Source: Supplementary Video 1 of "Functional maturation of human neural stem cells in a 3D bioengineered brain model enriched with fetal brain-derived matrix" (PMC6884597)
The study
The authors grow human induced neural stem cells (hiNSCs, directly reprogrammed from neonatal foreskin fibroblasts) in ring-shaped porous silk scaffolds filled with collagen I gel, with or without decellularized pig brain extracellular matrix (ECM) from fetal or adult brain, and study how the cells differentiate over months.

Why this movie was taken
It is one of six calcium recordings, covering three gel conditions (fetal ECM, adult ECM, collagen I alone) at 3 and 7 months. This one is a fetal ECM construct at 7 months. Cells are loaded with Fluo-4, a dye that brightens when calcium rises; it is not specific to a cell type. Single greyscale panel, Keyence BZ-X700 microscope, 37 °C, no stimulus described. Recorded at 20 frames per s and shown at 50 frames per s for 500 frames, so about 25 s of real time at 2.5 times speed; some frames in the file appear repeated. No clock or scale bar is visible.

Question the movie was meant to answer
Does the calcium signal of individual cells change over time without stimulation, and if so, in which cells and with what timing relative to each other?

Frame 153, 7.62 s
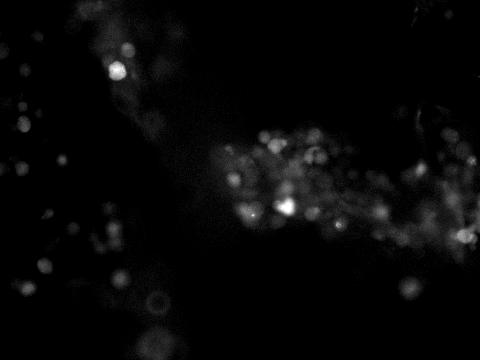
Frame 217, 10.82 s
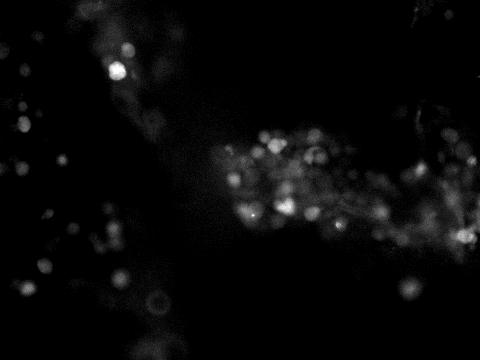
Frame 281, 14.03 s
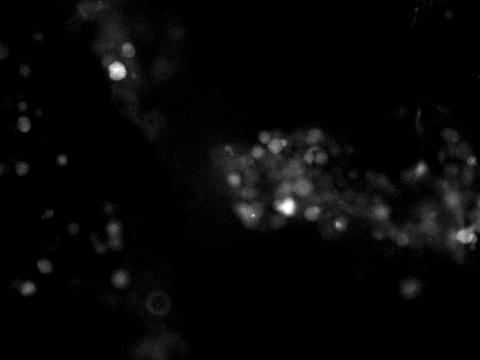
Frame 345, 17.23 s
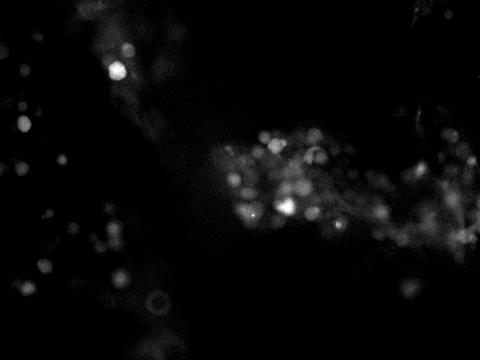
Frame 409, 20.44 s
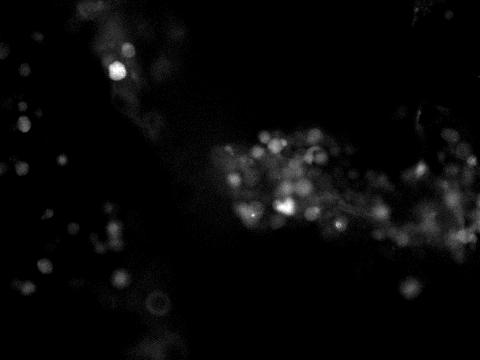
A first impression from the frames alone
Separated somata change pace together while the strongly active soma between them keeps its own timing. Seen: the first two cells rose within 0.2 s of each other in 18 of 19 compared events (about 10 or 11 expected by chance, from the notes). They slow to 0.7-0.8 s intervals together near 12-17 s. The active lower-edge soma between them drifts against both. Established: neurons with a common synaptic drive or electrical coupling can share irregular intervals, whereas independent pacemakers normally drift apart. Inference: a sparse functional link skips the nearest active cell, which argues against simple calcium spread or bulk potassium build-up. The group was picked after viewing, and few cycles are available.

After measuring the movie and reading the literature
Two distant cells' shared rhythm may be chance
Two separated cells brightened in step for about seven seconds, but one such match among many cells flashing at similar rates is at the edge of what chance gives, and the cell between them also came into step with one of them later.

The tests that would settle this cannot be run: unscaled raw frames, minutes of recording, and synapse or gap-junction blockers. Of those that can, two all-pairs tests go against a distant link, one run-length test is borderline for it, and one other movie has a similar episode.

Seen. Right soma A and left soma B give clear sawtooth calcium rises after removing repeated frames and a brightness rescaling that follows central soma C. 18 of 19 B rises fall within 0.2 s of an A rise. From 12.0 to 19.1 s ten rises in a row match within 0.1 s. They are at chance before 11.5 s and mismatch after 19.1 s.

Is it more than chance? A ±0.2 s window on a 0.1 s grid covers most of each cycle: 13 of 19 are expected, and some slow pair reaches 18 of 19 in 98% of shuffles. At 0.1 s, A-B ranks third of 166 pairs, P=0.50. Against my reading, its run of ten is the longest of 64 slow pairs (P=0.05 and 0.065), although P=0.59 across all 167 pairs. Two unrelated main-movie pairs exceed the family-wise limit, one 310 px apart, and I cannot explain them.

Other movies: 1 of 5 has a comparable episode (other2, 11 events, P=0.005), with lags drifting through zero and then slipping. In other3 the best pair is a rescaling artefact. Three 3-month movies are nearly silent. Runs of ten or more occur in 2 of 106 within-movie slow pairs, and in 1 of 245 pairs taken from different movies, which cannot interact.

The central cell does not stay apart: 10 of 10 B rises from 15.2 to 21.3 s are within 0.1 s of a C rise. That window was chosen afterwards and its automatic run of 7 is ordinary, so I claim no B-C link, only that 'keeps its own timing' fails late. With it goes the argument that coupling skips the nearest cell. Adjacent B and D agree best, also picked afterwards.

Paper: Figs 5 and 6, Supp. Figs 3-5 and the text passages read contain no event timing between cells. Small synchronized groups in human networks are known.

Verdict (inference): the alignment is real for about seven seconds in one pair; a sparse lasting link is not supported. Chance is likeliest (58%), brief coordination possible (32%). Cause untested.

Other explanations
1. Intermittent coordination by synapses, gap junctions or shared input, in a few cells (about 32%). For: B-D, the 10-event A-B run, the late B-C run, the other2 episode. Against: windows chosen after viewing; by automatic event detection the B-C run is 7, equal to the median best shuffled slow pair; the other2 lags pass from +0.1 to -0.1 s and then slip, as two near-equal free rhythms would. B-D was left out of the all-pairs test (under 20 px); its z of 3.75 exceeds the 3.42 limit set without it, its run has single-pair p 0.019.

2. Lasting sparse link A-B that bypasses C (about 5%). For: near-zero lag for 7 s. Against: chance before 11.5 s, mismatch after 19.1 s, D-A weak, C in step with B later.

3. Display rescaling (about 1% for A-B; real elsewhere). Explains the other3 pair: only 5% of the dim cell's events rise in the uncorrected trace. A and B rises survive uncorrected in 97% and 96%.

4. Lost frames changing all rhythms together (about 3%). For: several cells have short intervals near 11-12 s. Against: fast cell E does not shorten there (0.275 s against 0.30 s before), and far cell I is unrelated to A and B. Decay rates could not decide.

5. Scattered light from A to B (<1%): slope -0.06 while B was silent.

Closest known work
Nearest: PMC6739638 (passages opened): networks from dissociated human cerebral organoids; at 16 days mostly non-synchronized with some small synchronized groups. Same: a few in-step cells among independent ones. Differs: 1 s imaging interval, receptor drugs used. Left as new, if real: 7 s episodes at about 1.3 Hz in 7-month hiNSC constructs.

PMC4166320 (passages opened): mouse neural progenitors, pair cross-correlation with a scrambled-trace cut-off; mostly neighbours linked; gap-junction block and Cx43 knockdown. Differs: sampling 0.2-1 Hz.

PMC7841403 (passages opened): silk-collagen mouse cortex protocol, 5 Hz, pairwise cross-correlation networks and surrogate resampling of synchrony. Closest scaffold; differs in species and in mesoscale ROIs.

PMC5845705 (passages opened): human stem-cell networks, GABA and gap-junction drugs, 2 Hz; network-wide events.

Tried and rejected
A first surrogate test used continuous shifts against 0.1 s-gridded events and made most pairs look significant; redone on the grid. My earlier statement that the other movies held only about as many matched pairs as expected is withdrawn: 4 of 55 pairs at p<0.05 was right, but the best pair in each of the two passes family-wise correction. The other3 one is a rescaling artefact; the other2 one is not explained. Two main-movie ROIs were dropped from all-pairs tests: (116,69), whose trace follows the gain (r -0.88), and a weak cell at the bottom edge (145,351). The all-pairs output in a check was cut off and rerun in a check. Not possible here: unscaled raw data, longer recordings, channel or receptor blockers.

